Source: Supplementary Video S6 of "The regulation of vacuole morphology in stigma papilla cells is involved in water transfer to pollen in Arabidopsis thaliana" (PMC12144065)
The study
Papilla cells are the elongated cells on the stigma surface that receive pollen and supply it with water. The authors film vacuoles in living papilla cells by confocal microscopy, with and without pollen, after chemical treatments and in a mutant, and separately measure pollen hydration.

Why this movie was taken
It belongs to a set comparing mock treatment with three chemicals reported to affect vacuoles in plant cells. It shows an unpollinated papilla cell (Col-0 background, 35Spro-TTS::GFP) treated with 500 µM wortmannin, a phosphatidylinositol 3-kinase inhibitor, then air dried for at least 30 min before imaging. Green is GFP targeted to the tonoplast, the vacuole membrane; there is no other marker. Single panel; in the paper's figures the cell tip is at the top. Five optical slices 1 µm apart were taken every 10 s; the paper's figures show the medial slice. The printed clock runs from 0 to 590 s. Scale bar 10 µm.

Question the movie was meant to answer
How do the shape and movement of the vacuole membrane behave over about 10 min in a papilla cell given this treatment?

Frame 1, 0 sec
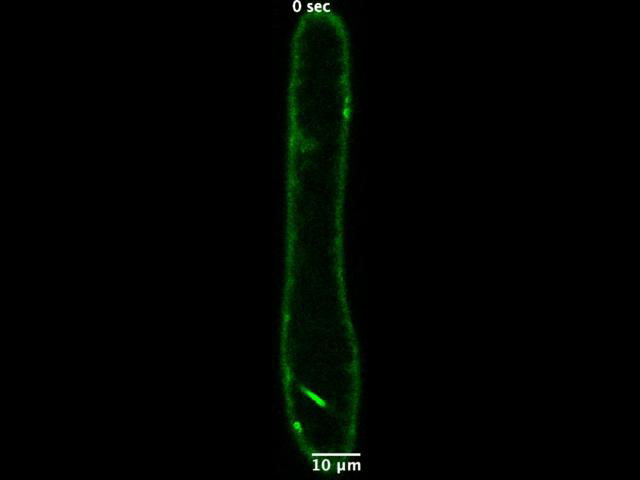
A stigma papilla is a single elongated cell that receives pollen and supplies it with water, and most of its volume is usually vacuole. TTS::GFP labels the tonoplast, which separates the watery vacuole lumen from a thin layer of cytoplasm pressed against the wall. In many plant cells, cytoplasmic strands sheathed in tonoplast cross the vacuole, and actin and myosin keep remodelling them. Wortmannin blocks the PI 3-kinase that makes PI3P, a lipid needed for traffic to the vacuole; in other Arabidopsis cells it promotes vacuole fusion and swells late endosomes. At 500 µM it may hit other kinases too, so effects need not come from PI3P alone.

Here the tonoplast lines nearly the whole cell periphery around one large, dark lumen, so in this slice the cell holds essentially one open vacuole with few internal membranes. The smooth, rounded outline suggests that the cell remains turgid. Near the base, a straight bright rod about 6 µm long lies in the lumen, probably a tonoplast fold or strand cut edge-on, with stacked membranes explaining its brightness. A ring about 1.5 µm across beside the wall is a small membrane-bound sphere, perhaps a tonoplast bulb or small vacuole. A faint patch higher up may be tonoplast around a cytoplasmic pocket. One frame cannot show whether wortmannin caused this simplicity, or whether anything moves.

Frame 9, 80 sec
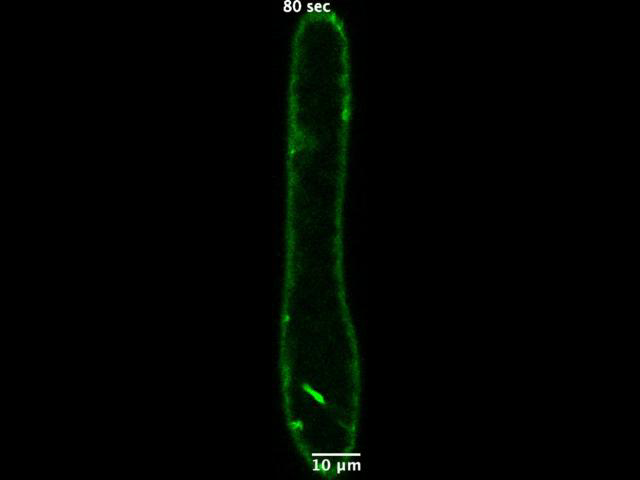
The tonoplast keeps its overall layout, one open vacuole lined by a thin peripheral layer, while its few internal membranes flex in place. The rod steepens by about 15° until 60 s, then swings back almost to its starting angle by 70–80 s, with little net travel. Its lower end tapers into a faint tail, and from 60–80 s a thin strand reaches into the lumen from the opposite wall, roughly in line with it. This supports the idea that the rod is the brightest part of a tethered strand or folded sheet, mostly outside this slice, although the connection is not resolved.

The small sphere by the wall loses its clean ring shape and by 70–80 s is a wider, irregular cluster, so this membrane is deforming or turning through the focal plane. Membrane signal also rises at one shoulder of the tip from about 40 s. Weak actin–myosin pulling or passive jostling by moving cytoplasm could drive these changes. The tonoplast is therefore not frozen, but it is far quieter than in the study's mock-treated cell, where a tangle of strands and rings is redrawn within 10–20 s. One cell of each cannot prove that wortmannin is the cause.

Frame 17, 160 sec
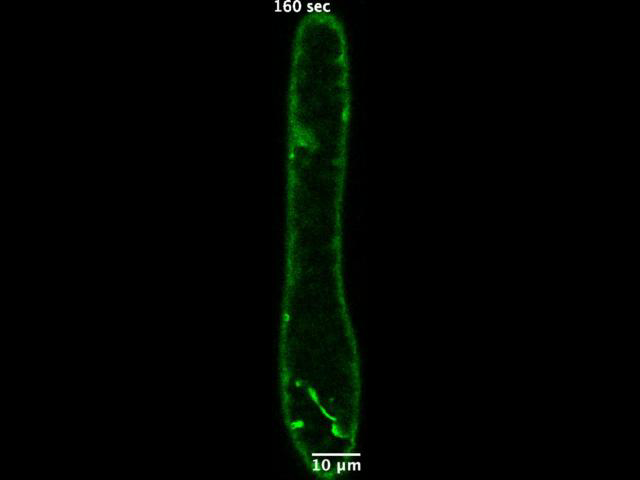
The tonoplast near the base now shows what looks like a strand or folded sheet spanning much of the vacuole, and its remodelling is fastest between about 120 and 150 s. The rod first holds its position. By 120 s it has a hooked tail, and by 130 s it has become a long, thin profile almost meeting the strand from the opposite wall. By 150 s this profile is bowed, and a thick, bright membrane body lies near that wall, still tethered to it by a thin strand at 160 s. This strengthens the earlier idea of one tethered structure, although a small gap remains.

The rod dims as the lower body brightens, then partly recovers, so membrane or cytoplasm may be shifting along the strand. A sheet tilting through the focal plane would look similar. The pocket nearer the tip becomes denser and more sharply bounded, while the wall-side cluster stays anchored. From about 110 s a faint haze also starts to rise across the lumen, up by roughly a third to a half at 160 s, which is either membrane gathering or the slice beginning to catch more peripheral cytoplasm. Despite wortmannin, local tonoplast movement continues within a vacuole that is still open.

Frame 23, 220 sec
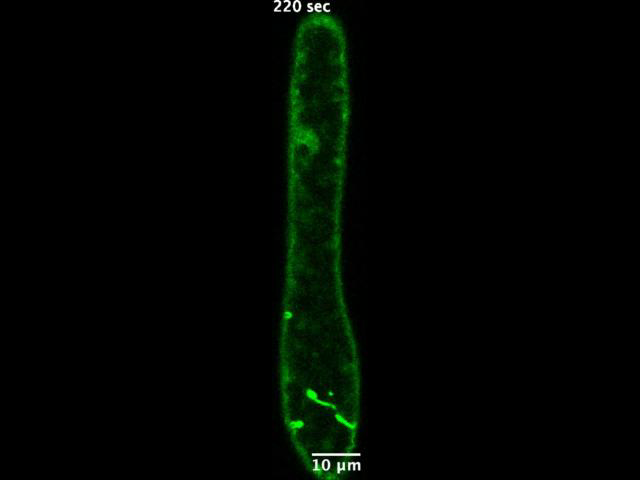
The tonoplast structure near the base swings and bends while its lower end stays beside the wall, so it is flexible rather than rigid. The lower body loses its hook, is a nearly straight rod running to the wall by 180 s, and then rocks back and forth by about 10° with no lasting change of angle. The gap to the upper strand narrows but never clearly closes. The upper end repeatedly dims and recovers within 10 s, while the lower body stays bright. This favours bobbing through the focal plane over membrane transfer along the strand. By 220 s it resembles a bulb on a thin stalk, perhaps a folded sheet seen from a new angle.

Nearer the tip, the pocket curves round a dark space about 2–3 µm wide by 210–220 s, probably cytoplasm and tonoplast wrapping a vacuolar lobe or an organelle. A bright, thin line of tonoplast appears along the basal wall from about 190 s. The basal cluster and a small ring higher on the opposite wall hardly move, so motion remains local. The haze across the lumen has roughly doubled since the start. It rises along the whole cell, which suits a slowly shifting slice better than a local membrane event, while the main vacuole still reads as one space.

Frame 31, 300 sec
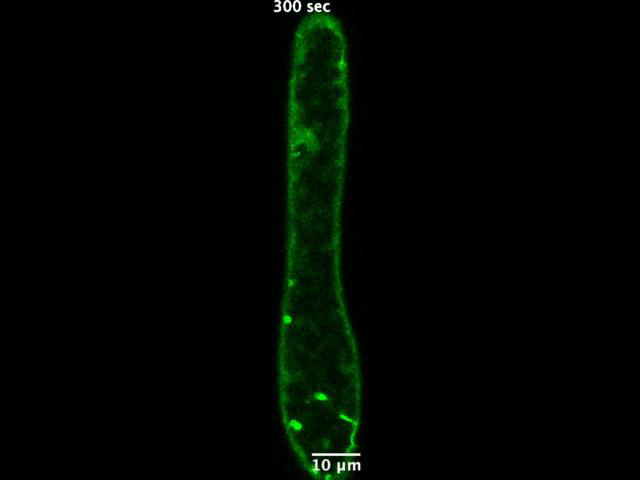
The tonoplast structure near the base keeps swaying beside the wall rather than growing or breaking down. Its middle and wall-side parts almost vanish at 230 s, return by 240–250 s as three aligned segments in nearly the same place, then fade again by 290 s. Such fast, reversible loss fits one flexible strand or folded sheet weaving through a thin optical slice better than repeated membrane fission and fusion. The wall-side part also disappears, so it no longer contrasts as a steadily bright lower body. The upper part persists as a rounded or oval bulb, perhaps a thicker fold.

The cluster on the opposite wall now resolves into a ring joined to a denser lobe, still anchored. A bright spot on the tonoplast near one side of the tip enlarges at about 280 s and holds its place, with a thin line above it by 290–300 s, probably a small local fold. The pocket below stays in place, and the bright line along the basal wall strengthens. Residual cytoplasmic motion could drive the swaying. The lumen haze, about twice its starting level, levels off from about 240 s, and no strand network crosses the vacuole.

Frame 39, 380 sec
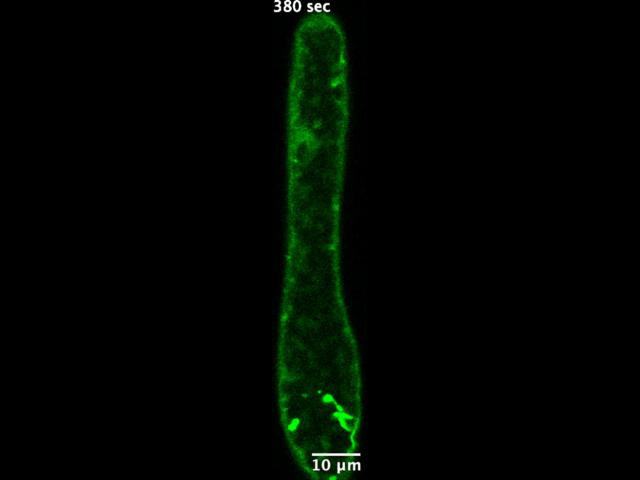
The tonoplast bodies near the base briefly line up as what looks like one branched profile. At 330 s the bulb extends a thin stalk toward the tip of the wall-side strand, which has steepened. Both shorten in this slice by 370 s. Within the next 10 s a continuous profile appears, with the bulb on a stalk leading to a fork with arms toward the wall. This bridges the gap seen until now, but a single frame cannot separate true continuity from contact or overlap within the slice. Because the change is so abrupt, membrane most likely rotated into the focal plane, although brief fusion cannot be excluded.

The cluster on the opposite wall is now a compact two-lobed body about 3 µm long. It swings from lying across the lumen at 310 s to upright by 330 s and keeps tilting the same way to 380 s, a turn of roughly 100° near its wall attachment. Nearer the tip, the wall spot dims while another brightens about 4 µm lower on the same wall, so these small folds stay put and vary in brightness. The wortmannin-treated tonoplast thus keeps moving locally, while the lumen haze holds at somewhat more than twice its starting level and no strands divide the vacuole.

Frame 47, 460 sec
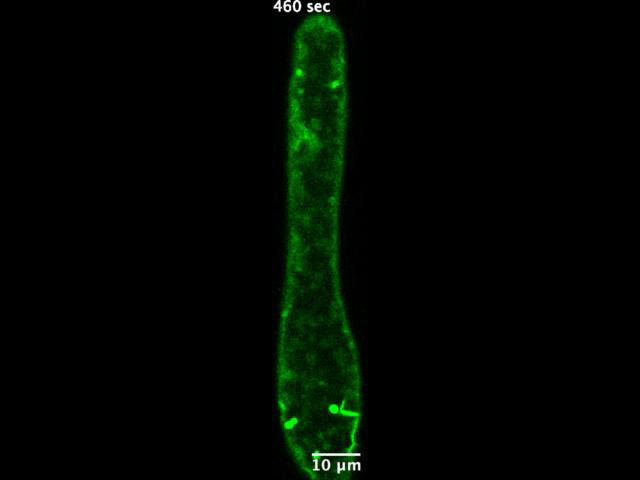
The tonoplast structure near the base behaves like a hinged, folded sheet, with its parts swinging faster than they travel. Its fork collapses to one bar by 390 s, splits into two nearly parallel rods by 410 s, reopens as a V at 430 s, becomes a single thin rod at 450 s and is a wide V at 460 s. The V joins on its lumen side, as expected for two leaves of one fold, though two overlapping sheets could look similar. The bulb loses its stalk by 410 s, rounds to about 2 µm and drifts roughly 2 µm toward the base and nearby wall. The link seen at 380 s breaks within 10–20 s, so it may have been contact or overlap.

A bright rod at the wall midway along the cell swells by 400 s, turns, and fades by 430 s. Briefer streaks showed at this same stretch of wall at 130, 200 and 360 s, so it is probably one wall-held fold repeatedly crossing the slice. A spot on the opposite side near the tip appears by 450 s. Wortmannin has not stopped tonoplast motion. By 460 s the lumen haze is about three times its starting level and visibly mottled, while the peripheral signal stays about the same. This suggests more peripheral cytoplasm entering the slice, though finer internal membrane is possible.

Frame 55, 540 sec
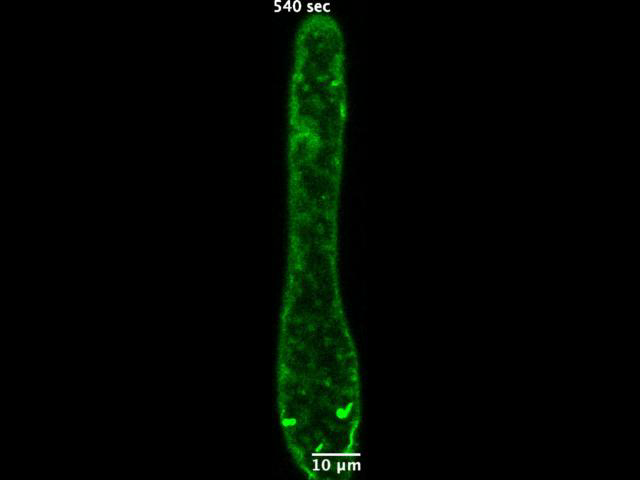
The bright membrane bodies near the base now behave like thin sheets turning beside the bulb. At 470 s two straight rods reach from the bulb toward the nearby wall; by 490 s only a short, faint one remains. At 510 s a rod about 4 µm long lies in the lumen on the bulb's other side, and 10 s later a dimmer, broad oval about 4 by 2.5 µm lies almost at the same place. This is what a sheet should look like as it turns from edge-on to nearly face-on, so rods can vanish without membrane breaking down. By 530–540 s a rod again lies on the wall side, joined to the bulb in this slice. A wall anchor is therefore unproven. The bulb drifts only about 2 µm toward the wall, mostly in short steps well below the 2–3 µm in 10 s I would estimate for a free body this size, so it is probably tethered out of plane.

The opposite two-lobed body swings to lie across the lumen by about 490–510 s, then holds. Lumen mottling jumps between 450 and 490 s as the upper cell's outline narrows, which favours the slice shifting off the midline. Most patches, about 1–2 µm across, keep their places from 480 s, unlike vesicles loose in sap. The pocket nearer the tip still arches round a dark space.

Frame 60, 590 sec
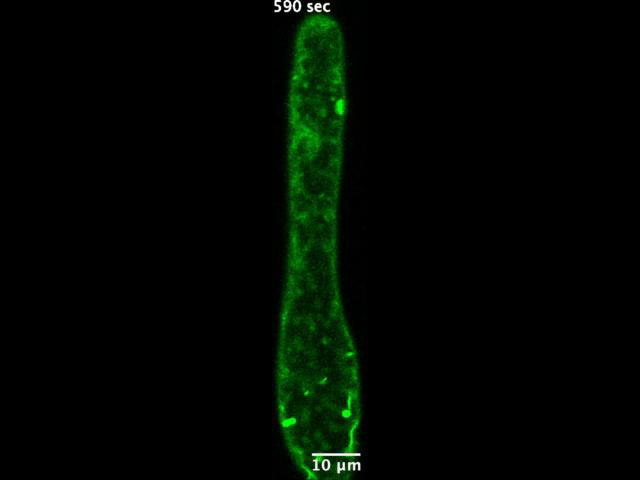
The tonoplast ends the ten minutes with the same few restless membrane bodies and no network of transvacuolar strands, but the lumen is no longer clear. Its mottled signal is now about four times the starting level, while the signal at the cell edge has fallen only slightly, and the mottled patches still hold their places. The upper cell outline is about 1–1.5 µm narrower than at the start, whereas the base is about 1 µm wider. A slice that has tilted or drifted toward peripheral cytoplasm explains this better than uniform water loss, although new internal membrane cannot be excluded.

Near the base, the bulb loses its rod gradually between 550 and 570 s, then a thin rod about 4 µm long rises from it toward the tip by 590 s. The bulb itself shifts only about 1 µm, which again suits a thin sheet turning around a thicker membrane body. The two-lobed body flips upright at 550–560 s and back by 570 s, so it still pivots at its wall.

Nearer the tip, a thin bright line on the wall becomes a compact 3 µm body by 550 s and stays. A bright patch lay at this same stretch of wall for the first four minutes, so it may be the same fold returning to the slice. A short rod also persists lower on that wall from about 560 s.

Against the mock cell, which keeps rebuilding internal strands within 10–20 s, this tonoplast is simpler and slower. With one cell each, the cause stays open.

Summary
A stigma papilla holds most of its water in a vacuole, and the tonoplast separates that store from a thin cytoplasmic layer. At 0 s the tonoplast lines the periphery around one large, dark lumen, with a rod near the base and a small ring at the opposite basal wall. From about 120 s the basal membranes lengthen, bend and rock. They form a long profile around 150–160 s, join in the slice at 380 s, open as a V at 460 s and change partners until 590 s. At 510–520 s a 4 µm rod gives way to a broad, dim oval in nearly the same place. Thin sheets turning through focus explain this better than repeated fission and fusion. From about 280 s the bulb crosses some 7 µm of the lumen to the nearby wall, about 1.5 µm per minute. The ring becomes a two-lobed body that pivots at its wall, and a cytoplasmic pocket nearer the tip comes to arch round a dark space.

The lumen does not stay clear. From about 110 s a haze rises through it, doubling by 220 s and reaching about four times its starting level as a mottle by 590 s.

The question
In this wortmannin-treated papilla, the tonoplast keeps one main vacuole with no network of transvacuolar strands, while a few membrane bodies swing, bend and change profile within 10–30 s, without obvious long-range flow. The frames at 0, 160, 300, 460 and 590 s show this. The mock-treated cell differs: strands and rings cross it and are largely redrawn within 10–20 s. The fine pattern inside the cell correlates about 0.5 between frames 10 s apart in the mock cell and 0.8 here, and after 60 s about 0.2 and 0.6. Cells given 1, 33 or 100 µM stay near the mock value (0.4–0.55). The 500 µM cell is therefore simpler and slower, not frozen. Each condition is one movie, the mock cell has a quieter spell of its own around 100–340 s, and the drug was already present at 0 s. The difference fits a high-dose effect but cannot prove it, or show that PI3P loss is the route.

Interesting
First, the mottle. Its patches are 1–2 µm across and mostly keep their places late in the movie, so vesicles loose in sap are unlikely. The upper outline narrows by 1–1.5 µm while the base widens, and total signal in the cell doubles. A slice moving toward peripheral cytoplasm explains all three; new internal membrane remains possible. Confidence is high that signal rises, moderate for drift or tilt. Full z-stacks with a lumen dye and a plasma membrane marker would decide.

Second, very bright, thin rods and V shapes turn around a rounded body. Bulbs described in other Arabidopsis cells are multilayered tonoplast folds, and some may be favoured by GFP tags that dimerize (PMC4411111). Confidence is moderate for sheets, low for cause. Faster 3D imaging and a tonoplast marker with monomeric GFP would test this.

Third, strands are missing here, yet in Arabidopsis hypocotyls 33 µM wortmannin increased transvacuolar strands (PMC5181587). In Chara cells 25–50 µM slowed cytoplasmic streaming, and wortmannin also inhibits PI 4-kinases (PMC4891338). A high dose that weakens streaming could thus leave the papilla vacuole simple and slow; this is a guess. Filming streaming and actin across the dose series, with washout and a viability dye, would test it.

